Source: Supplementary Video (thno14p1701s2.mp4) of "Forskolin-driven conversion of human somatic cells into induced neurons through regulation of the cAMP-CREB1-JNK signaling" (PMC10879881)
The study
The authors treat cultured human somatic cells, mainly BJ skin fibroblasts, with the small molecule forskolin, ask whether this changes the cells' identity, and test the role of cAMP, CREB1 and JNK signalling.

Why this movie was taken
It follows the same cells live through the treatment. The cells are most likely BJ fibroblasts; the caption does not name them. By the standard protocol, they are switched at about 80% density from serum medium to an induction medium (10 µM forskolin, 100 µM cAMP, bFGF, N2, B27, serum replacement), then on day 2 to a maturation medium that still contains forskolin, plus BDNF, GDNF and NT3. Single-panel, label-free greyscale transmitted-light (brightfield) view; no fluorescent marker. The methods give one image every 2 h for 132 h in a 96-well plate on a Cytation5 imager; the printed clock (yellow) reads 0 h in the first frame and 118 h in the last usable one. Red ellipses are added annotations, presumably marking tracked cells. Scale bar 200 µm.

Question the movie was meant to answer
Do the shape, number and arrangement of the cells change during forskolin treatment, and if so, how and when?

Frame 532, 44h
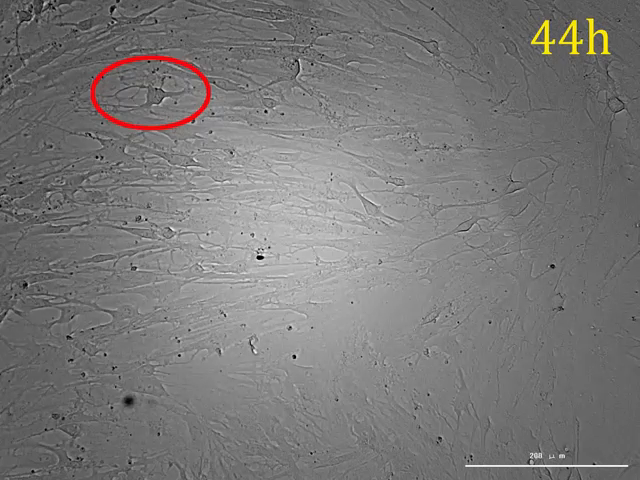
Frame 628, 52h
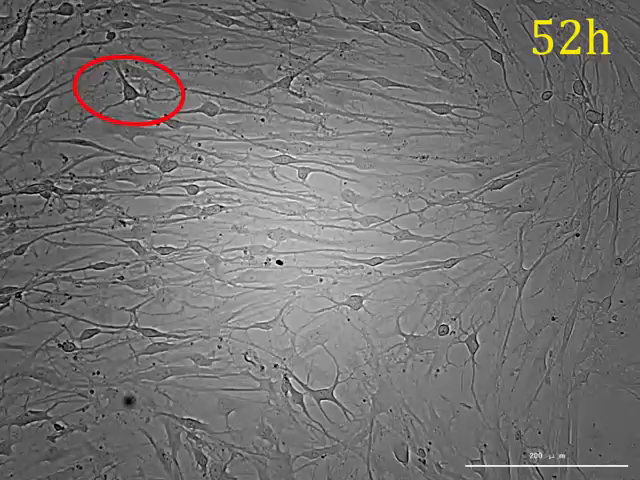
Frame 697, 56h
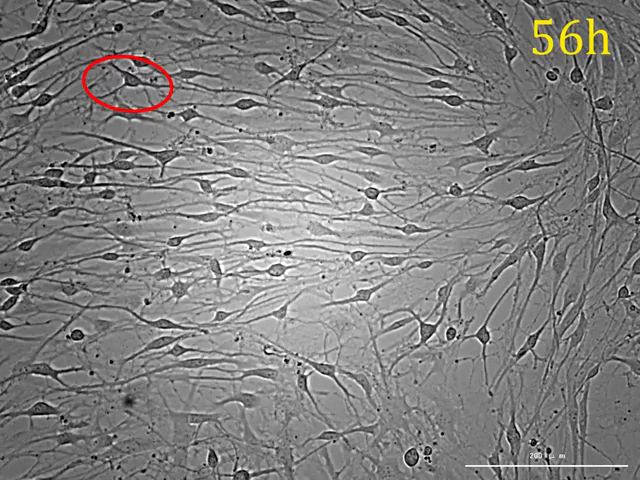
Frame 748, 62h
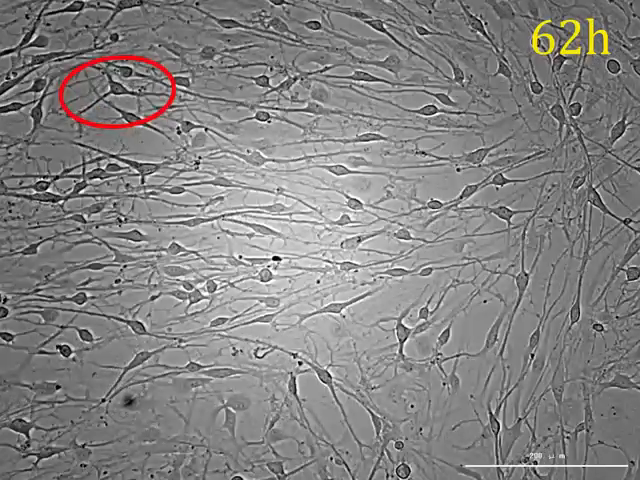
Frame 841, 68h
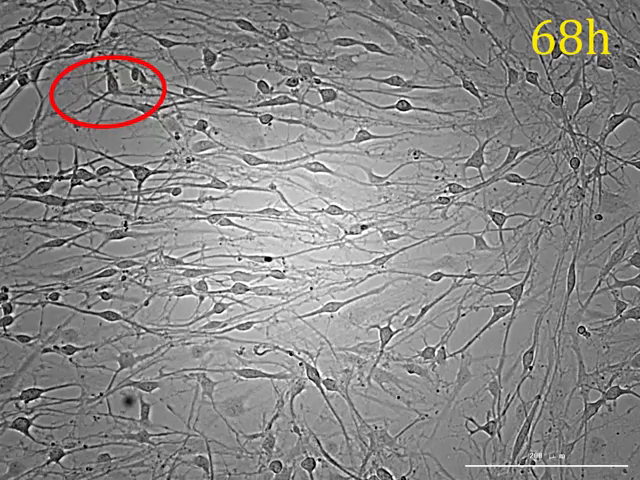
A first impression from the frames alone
Flat cells may become star-shaped when rounded holes open in the thin lamella, leaving arms as the strands between holes. Seen: a flat, granular cell at 40h is a compact body at 44h, with thin arms curving around rounded openings. The earlier note places rounded clearings beside its centre at 42h. A broad, thin patch at 112h is a star with at least five straight arms by 116h, after clearings opened at 114h. Smooth, round clearings with concave borders also appear at 96h and 108h. Established: cAMP-raising toxins and RhoA inhibition open round transcellular tunnels in thin endothelial cells, described as cellular dewetting. Inference: forskolin-treated fibroblasts may retract the same way, so a many-armed, neuron-like outline could be made by subtraction rather than neurite outgrowth. The 2h interval and softened ring interior leave this open.

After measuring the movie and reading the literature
Star-shaped cells emerge as round clearings open
In forskolin-treated human cells, a few flat cells (five transitions examined, probably a minority route) turn into many-armed "neuron-like" stars within about 2-6 hours as rounded clearings open around the nucleus and leave the first arms between them, although whether these are true holes in one cell is unproven.

Forskolin raises cAMP, and the source paper reads the resulting branched cells as new neurons. The narrower question is how a flat cell becomes a star.

Limits come first. No image follows a hole from birth inside one cell, membranes are unlabelled, images are 2 h apart, and there is no untreated movie. A random sample of compact bodies at 54 h shows the sequence in only about 1 of 13. It is not the general route; most cells narrow into bipolar shapes.

The observation itself is real. The movie holds 60 images with an unbroken clock. The ringed cell is a faint granular sheet at 40 h, has two clear spots beside its centre at 42 h, and is a compact body with arms around clear bays at 44 h. At 112 h the ringed patch has one bright crescent beside its nucleus; at 114 h it has rounded clearings, two of them 23-26 um across; at 116 h it has about five arms. Three cells outside the softened ring do similarly, so ring compression is not the cause. The clearest is flat at 48 h, notched at 50 h, surrounded by rounded clearings at 54 h (one 748 um2, solidity 0.95) and a star at 56 h. That makes five chosen transitions, with convincingly closed outlines in two.

The interpretation is partly supported. At 54 h and 114 h the arms are the partitions between clearings, and stars appear with several arms as the body compacts, which favours withdrawal of cytoplasm for the first arms. Against true dewetting, the 44 h bays are leaky, and random seeds pass the enclosure test 15-25% of the time once gaps exist. Against pure subtraction, one arm measures about 34 um at 46 h and 111 um at 52 h (hand-chosen ends). Ordinary margin retraction with fibres left at adhesions is the leading mechanism. Lower tension through cAMP is untested here.

The paper reports bipolar shape from 24-36 h, shows concave stars as stills, low-power views of other cells and an outgrowth scheme. I found no account of clearings. Retraction is the standing criticism of neural induction in stromal cells; round openings under raised cAMP or RhoA inhibition are known in endothelium, to about 10 um radius. What remains new is the rounded clearing with arms as partitions in these fibroblast-like cells.

The deciding test is sparse membrane label imaged every minute from 38 to 56 h, with an untreated control.

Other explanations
1. Ordinary margin retraction with fibres left at adhesions, no hole inside the cell. FOR: bays at 44 h and 50 h are open or leaky. AGAINST: nearly round, enclosed outlines at 54 h and 114 h. Likelihood 0.5; shares the subtraction reading, and is the leading mechanism.

2. Gaps between neighbours, bounded partly by other cells' arms. FOR: 108 h lies between two cells; rims at 114 h touch neighbouring strands; gaps pass the same measurement late. AGAINST: strands converge on one soma at 54 h and 114 h. Likely for 96 h and 108 h; 0.2 as the full account.

3. Active neurite outgrowth. FOR: cell B's arm lengthens about threefold in 6 h; the paper draws it. AGAINST: multi-armed at first compaction; though 2 h is long enough to hide fast growth. Likelihood 0.2 for first arms of the 5 cells, higher for later length.

4. Annotation, compression or focus artefact. FOR: softened ring interior. AGAINST: same change in 3 unringed cells. Below 0.03.

5. Medium or serum change rather than forskolin: no untreated movie, cannot be tested; it concerns cause, not the shape change.

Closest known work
Nearest: PMC10848534 (opened at key passages). It states the standing criticism that stromal cells gain neural shape by retraction of cytoplasm rather than neurite growth, citing Neuhuber 2004 and others (not opened), and itself argues for flat-to-sphere-to-neurite extension. SAME: retraction as source of a neuron-like outline. DIFFERS: bone-marrow cells, spherical intermediate, no rounded clearings in passages read. LEFT AS NEW: only the rounded shape of the clearings, with arms as partitions, in forskolin-treated (probably BJ) cells.

PMC5490010 (opened at passages): endothelial transcellular tunnels from RhoA inhibition or raised cAMP, described as cellular dewetting, to about 10 um radius, then resealing. SAME: smooth round openings, cAMP link. DIFFERS: endothelium, reseal, no arms; clearings here are about 23-49 um in equivalent diameter.

PMC10959525 (opened at passages): mechanics of those tunnels; no fibroblast stars found. PMC9223806 (opened at passages): review; tunnels in endothelium and rounding of other cells including fibroblasts; no arm formation in passages read. PMC3510439 (opened at passages): forskolin via PKA and RhoA gives neuron-like outline in prostate cells in about 1 h; no hole mechanism found. PMC6393535, PMC5125369: openings only, forskolin/IBMX neural-like change in stromal cells.

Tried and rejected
General mechanism for the culture: rejected, about 1 of 13 sampled cell bodies. Ring artefact: rejected, 3 unringed cells do the same. Automatic hole count as proof: non-specific after about 50 h. 44 h clearings as closed holes: not supported by rim depth. Pure subtraction: not supported for cell B, whose arm measures longer with time. Soma darkness as timing measure: too noisy, hand-chosen centres. Cell near (345,110) at 98-114 h and area near (520,270) at 40-62 h: not convincing as further examples.

